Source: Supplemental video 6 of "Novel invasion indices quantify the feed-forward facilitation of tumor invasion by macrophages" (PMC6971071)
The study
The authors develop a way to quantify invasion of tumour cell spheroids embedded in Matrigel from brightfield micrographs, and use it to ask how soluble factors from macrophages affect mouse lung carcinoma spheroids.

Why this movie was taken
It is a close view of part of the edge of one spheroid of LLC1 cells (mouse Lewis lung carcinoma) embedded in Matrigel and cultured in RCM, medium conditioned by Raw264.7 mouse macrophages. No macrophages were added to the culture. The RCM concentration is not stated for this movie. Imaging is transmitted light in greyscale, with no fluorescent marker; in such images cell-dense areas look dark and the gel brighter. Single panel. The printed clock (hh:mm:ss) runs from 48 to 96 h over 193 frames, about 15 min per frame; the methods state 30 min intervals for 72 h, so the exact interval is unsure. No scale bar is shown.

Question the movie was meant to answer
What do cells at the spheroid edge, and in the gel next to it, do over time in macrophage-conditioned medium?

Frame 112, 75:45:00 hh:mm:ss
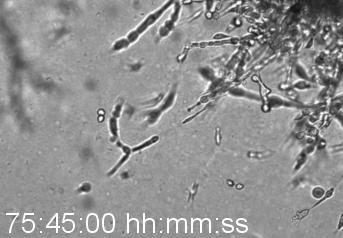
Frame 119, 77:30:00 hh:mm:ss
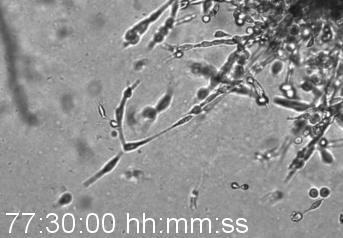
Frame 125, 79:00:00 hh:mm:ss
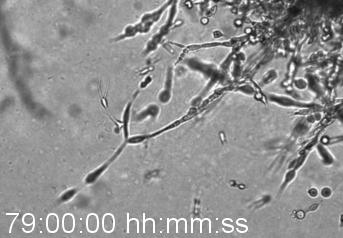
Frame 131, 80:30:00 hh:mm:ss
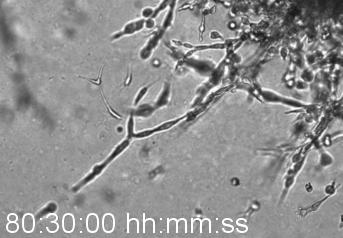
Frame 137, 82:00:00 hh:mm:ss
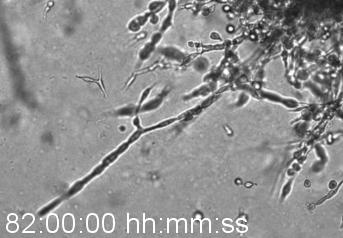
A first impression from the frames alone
Main-strand breaks are repaired within a similar 1-1.5 hours. Seen: three releases, of a multicellular front, a file and a single leader, are bridged by 77:00, 85:00 and 96:00. A rear- or inward-directed process is visible in each repair: from the stump in the first, from both sides in the second, from the leader in the third. Inference: detachment may often be a reversible state. Similar repair times despite different group sizes suggest that making a process and a new contact is limiting, rather than migration distance. Escape may be permanent only if the cell leaves process range within that time. Three events are few, and failed recaptures also occur.

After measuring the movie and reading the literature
Broken tumour strands rejoin, without one fixed timing
On one finger of lung tumour cells growing into gel, eleven breaks that later closed took from about 15 minutes to at least four hours, so the three similar repair times first noticed are not a general rule, although about half of the eleven do fall near 1-1.5 hours.

Three breaks in a growing strand of Lewis lung carcinoma cells were said to heal in a similar 1-1.5 h, suggesting that making a process and contact sets the pace. No cause can be tested here: there are no membrane, junction or nuclear markers, no 3D imaging and no perturbation.

The three breaks are real losses of visible continuity (3 of 3), with largest gaps of about 40, 25 and 18 pixels. The second and third close in 1.25-1.75 h and 1.0 h. The first closes in 1.25 h if a faint line counts, but after about 2 h or more at a fixed darkness threshold. Processes come from both sides in the first, not only the stump.

In the second break, the cell at the stump tip rounds, becomes two bodies, and these stretch into the gap as it closes. This looks like a division, seen once. The gap had already appeared one frame before the cell was round, so division as the cause is uncertain.

Including eight more breaks that closed, 6 of 11 lie near 1-1.5 h, 4 of 11 took 30 minutes or less, and 1 of 11 took at least 4.25 h. The four short ones are judged by eye, and one of them, at the bend, is weak. The long one is measured: a leader released at frame 104, up to 31-32 pixels away, is seen rejoined at 121; if that contact was not real, it lasted longer still. It contradicts a 1-1.5 h limit for recapture. A single repair time is therefore not a rule on this strand, but a loose typical time for larger gaps remains possible, since four of five clean larger gaps closed in about 1-2 h.

Breaks were counted because they closed. At least one front cell parts at about frames 78-80 and stays separate to frame 94. Video 7 shows varied rejoining by eye; video 5 is the same field and the control has almost no strands.

A faint line crosses the first two gaps in most frames but is not above control in the third. A tether and an empty channel would look alike.

The source paper describes detachment and channels, and merging back in control, without strand breaks or times. It is the nearest paper opened; related detachment and microtrack papers were read in passages. What is left is a modest description of reversible contact loss on one strand.

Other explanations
1. Fixed repair time limited by making a process and contact. For: 6 of 11 lie near 1-1.5 h; four of five larger measured gaps closed in about 1-2 h. Against: 5 of 11 lie outside, including the measured leader gap of at least 4.25 h. As a general rule 0.1; as a loose typical time for larger gaps 0.3. The mechanism is untested.

2. Some gaps are spanned by a thin tether, so the strand never truly broke. For: break 1 has a faint line in 5 of 5 frames 111-115 (p 0.035 to below 0.004); break 2 in 3 of 3 frames 145-147 (p 0.003-0.047). Against: frame 148 of break 2 shows none (z 0.7); break 3 shows none above the 400-draw control in 2 of 2 frames (p 0.27, 0.35), although the cruder flank test gave z 3.6 and 6.9 there; the released-leader gap shows it in 1 of 5 frames, and frame 132 not. At the break 1 site, earlier cells give similar contrast at frames 5-35. Probability 0.4 for break 1, 0.3 for break 2.

3. The line is an empty gel channel guiding cells back. For: repairs follow the old line; the authors mention channels. Against: brightfield cannot tell. Probability 0.4, compatible with the main view.

4. A cell division opened or timed break 2 (1 of 3 named breaks). For: spherical at 145-146, two bodies at 147-148, respread at 149-151. Against: no nuclear marker; the gap is already present at 144 while that cell is still elongated; the other side extends too. Division happened 0.85; caused the break 0.4.

5. Focus or projection. The gap ends stay sharp and move apart, but there is one plane only. Probability 0.1.

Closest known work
Nearest opened: PMC6971071, the source paper (full relevant text). Same movies; detachment and movement in channels in RCM, and merging back in control, stated in words. Left as new: loss and recovery of contact within a strand in RCM, and its times.

PMC9184589 (opened, passages): macrophages promote detachment of breast cancer clusters in 3D by time lapse. Differs: shedding; no rejoining in the passages read.

PMC8616115 (opened, passages): counts leading cells detached from Matrigel spheroids; no return in the passages read.

PMC9343607 (opened, passages): followers use collagen microtracks made by leaders; supports the channel rival. Differs: collagen, 4T1/67NR cells.

Not opened, search results only (leads): PMC3367809, neural crest chains with short-lived contacts; PMC4893160, laser ablation of leaders in neural crest; PMC7423972, mitotic rounding.

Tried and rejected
The straightened kymograph and fixed corridors failed where the strand moved sideways, mainly break 1 and the leader gaps; component gaps from tracked seeds and hand-read ends replaced them. A check values above 50 px include a second break or lost link elsewhere and are not used. Its printout was cut before the frame 100 and 108 events, so these stay unmeasured. A short proximal gap at frames 145-146 was left out because that region is crowded. The tether test searches several offsets and halos affect short gaps. Permanent escapes were not counted systematically, so no reversible fraction is given. Seven-odd search lists and passages of three other papers do not establish absence from print.

